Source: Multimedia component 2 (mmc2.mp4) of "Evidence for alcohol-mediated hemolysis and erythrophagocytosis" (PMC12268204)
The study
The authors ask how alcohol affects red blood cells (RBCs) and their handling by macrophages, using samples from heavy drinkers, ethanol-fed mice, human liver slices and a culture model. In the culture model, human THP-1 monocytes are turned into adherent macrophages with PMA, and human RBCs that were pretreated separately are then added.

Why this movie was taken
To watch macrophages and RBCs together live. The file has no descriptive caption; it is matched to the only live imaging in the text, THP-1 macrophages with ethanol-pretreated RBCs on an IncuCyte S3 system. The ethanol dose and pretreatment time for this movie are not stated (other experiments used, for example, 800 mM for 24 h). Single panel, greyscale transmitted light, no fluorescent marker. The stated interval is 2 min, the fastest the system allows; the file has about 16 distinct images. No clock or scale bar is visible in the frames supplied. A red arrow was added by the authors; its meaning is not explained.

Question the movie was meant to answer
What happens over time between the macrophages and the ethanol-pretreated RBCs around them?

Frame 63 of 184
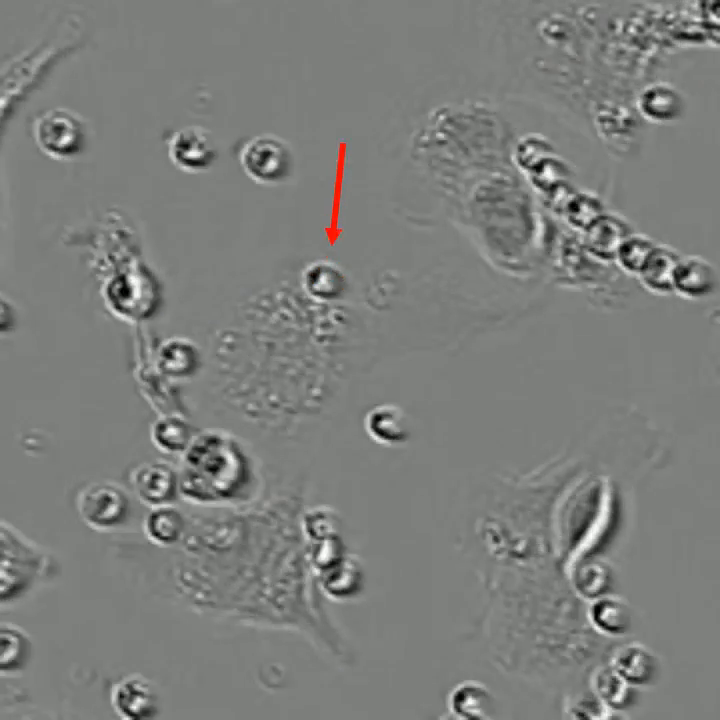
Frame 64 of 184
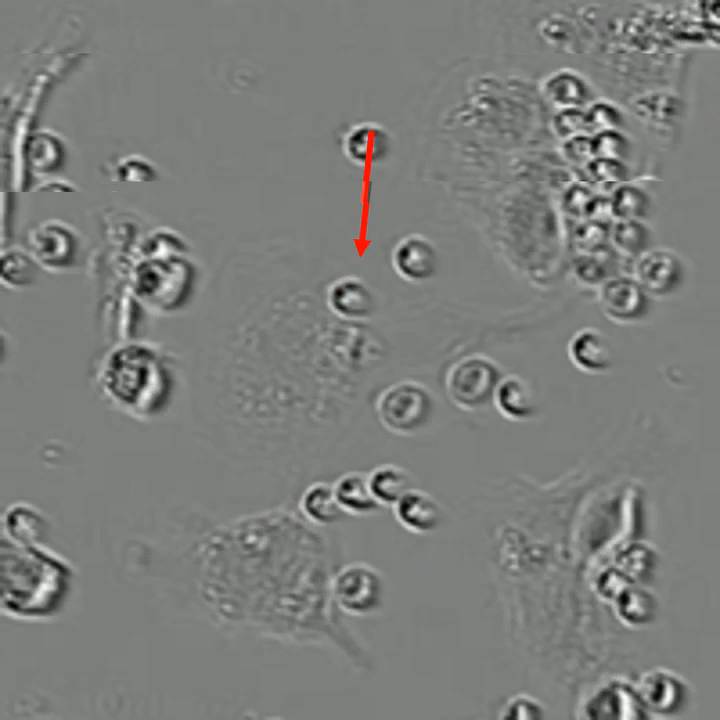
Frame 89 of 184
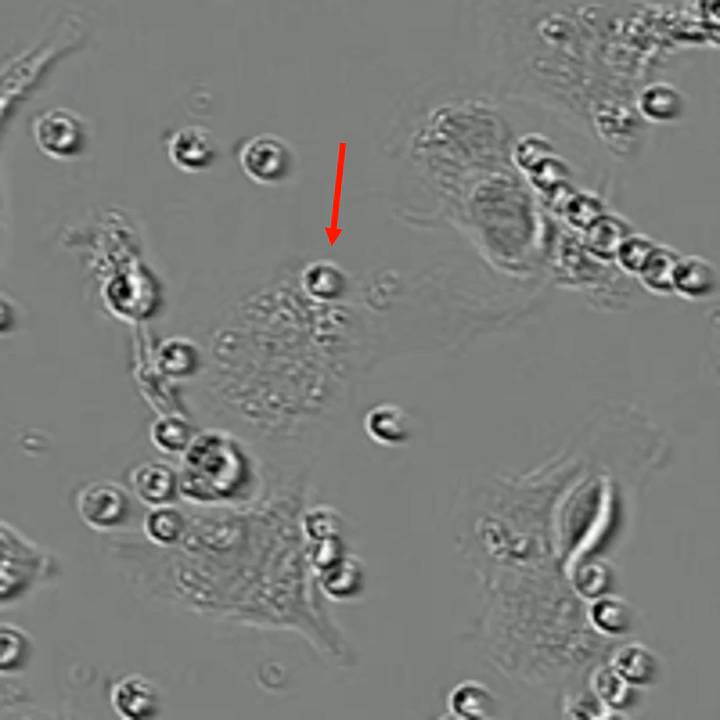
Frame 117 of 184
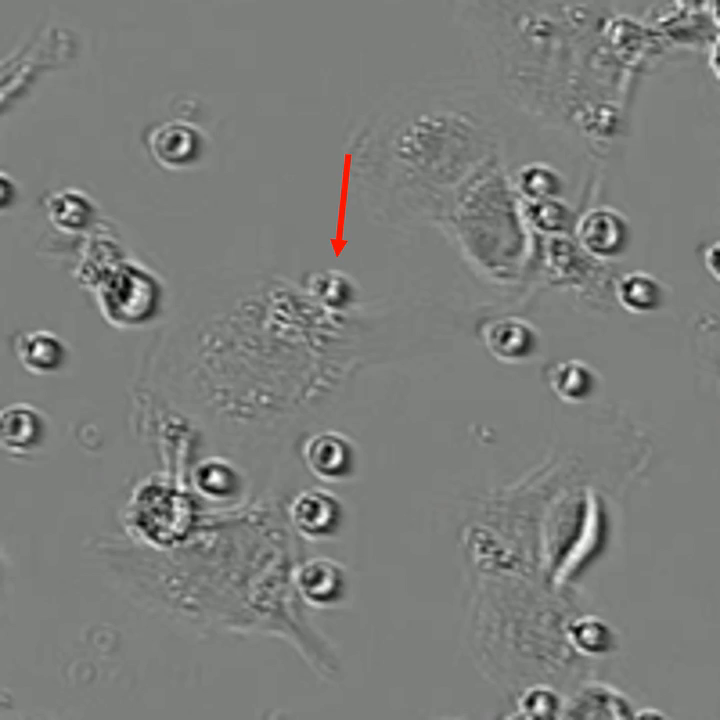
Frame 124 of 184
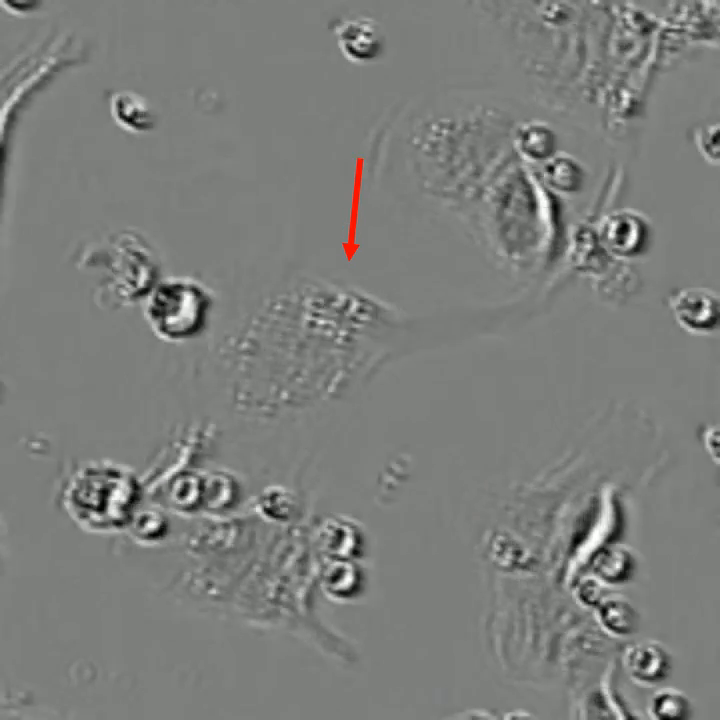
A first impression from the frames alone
The arrowed RBC disappears in the same interval in which its macrophage's lamella narrows into a process. Seen: the RBC stays at this margin in acquisitions one to three. In the fourth (frame 117) its inner side blends with coarse granules. In the fifth (frames 124/146) it is gone and the broad lamella has become a defined tapering process rooted at the same corner. A faint RBC-sized arc lies there in the sixth (frames 155/175). Inference: one contractile event could both draw in the lamella and close membrane over the RBC, so that uptake rides on cell-body retraction rather than on a classical local cup. Equally, the retracting edge could have shed the RBC, or the RBC could have lysed. Nobody set out to test a link between edge retraction and the fate of a bound RBC. This is one cell and one event.

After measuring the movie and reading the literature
Red cell vanishes as macrophage edge narrows
In one macrophage, one attached-looking red blood cell is gone in the next picture just as the cell's thin skirt becomes narrower and sharper, but this single coincidence cannot show whether the red cell was eaten, shed or burst, or whether the narrowing mattered.

What cannot be settled comes first. Whether the red cell was swallowed, and whether edge retraction helped, would need a label for inside versus outside, faster imaging, myosin II inhibition and many cells. This movie has one event, in one macrophage, over five intervals; the 184 frames contain only six real images.

Seen: the arrowed red cell sits on the macrophage's upper corner in images one to four and is gone in five and six. Contrast there falls from about 54 to 30 and 26, the granule level, and an RBC template matches no better than in cytoplasm (0.44-0.46, against 0.57-0.76 for RBCs at a neighbouring macrophage). In image four it looks two-lobed and touches granules. The reported arc in image six looks like edge fringes, not an RBC.

Also seen, less securely: the middle of the lamella narrows from about 80 px to 50-59 px, mainly in the interval of the loss. The rim in image four is barely visible, there is little narrowing beside the cell body, and part of the effect is sharper contrast. The corner and its RBC seem to shift one RBC width in the previous interval, so remodelling may have begun earlier, but that alignment is weak.

Untested: the red cell's fate. Uptake is the leading reading at about 45%, because the cell was stably placed, met the granules and left no outline, and the authors present uptake at this frame rate. Against it, no cup, internal RBC or clear rise in corner texture appears. Detachment is close behind, at about 38%. At three other macrophages, 9 of 53 detected RBC-intervals ended with no RBC within 35 px, a rough figure from an imperfect detector, and one stack fell by eye from about 12 to 3-4. So red cells leave margins elsewhere; whether those edges narrowed was not measured. Lysis is possible.

The retraction link is thus a coincidence of one. The idea itself is not new: retraction that internalises myelin debris is described in microglia (PMC6427835), and a later paper on the same imaging system reports rapid RBC uptake by rounded endothelial-like cells (PMC13163024).

The source paper reports the uptake and says engulfment was rarely seen directly. Figures 5-8 and the supplement text show nothing about the macrophage edge; the image in Suppl. Fig. 5D could not be displayed. The solid part belongs to the authors' own result, and what remains is a weak lead.

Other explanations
1. Detachment (about 38%). For: 9 of 53 detected RBC-intervals at three other macrophages ended with no RBC within 35 px (rough); the upper stack fell by eye from about 12 to 3-4; target release by macrophages is described (PMC8585483). Against: this RBC stayed through four acquisitions. RBCs in the stack also adhere to one another, so their loss is an imperfect comparison. I did not measure narrowing at those margins; the upper macrophage's edge also changes appearance between acq 4 and 5.
2. Lysis or ghosting (about 12%). For: blebbing and shrinkage of RBCs after 800 mM ethanol in Fig. 7A; faint roundish objects on the lamella in acq 2 and 3. Against: no RBC outline at the site, although my template was an intact RBC and compression could hide a ghost.
3. Retraction-driven internalisation, the first reader's idea (about 5%, a subset of uptake). For: mid-lamella narrowing falls mainly in the interval of loss. Against: 1 event; losses occur at other margins; narrowing beside the RBC is slight; movement may have begun earlier.
4. Artefact of loss (about 5%: composites, focus, drift). Against: clean frames of each acquisition agree, and RBCs at the lower macrophage remain detectable.

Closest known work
Nearest: PMC6427835 (opened): microglial filopodia and lamellipodia extend to engulf, then retract by actin/myosin contraction to internalise myelin debris. Same: retraction coupled to internalisation. Differs: microglia and myelin.
PMC13163024 (opened): oxidised RBC uptake by SK-HEP1 cells on the same system at 2 min, within about one interval, in rounded cells. Differs: endothelial-like cells, oxidised RBCs, rounding.
PMC8585483 (opened): myosin II aids late cup closure; sudden target release occurs. Differs: local cup force.
PMC7262594 (opened): fly macrophages engulf by lamellipodia or draw material in by filopods. Differs: apoptotic corpses in vivo.
PMC13117700 (opened): extension along opsonised needles is coupled to cell movement, retraction more weakly. Differs: needles.
Left as new: only a possible example in THP-1 cells with ethanol-treated RBCs, which is not shown.

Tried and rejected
Whole-image phase correlation gave errors near 1; landmark matching was used instead. A contrast-energy detector mixed RBCs with granules and is not used for losses. A template detector with boxes was better but undercounts the dense stack (7 found, about 12 by eye in acq 1) and includes false hits, so 9/53 is only a rough background. Single-frame lamella profiles were replaced by averages. The RBC-sized arc was tested and rejected. A retracting-versus-quiet comparison could not be made: only one lamella was measurable. The supplementary image could not be displayed. Literature searches found no direct match for RBC uptake tied to lamella retraction.

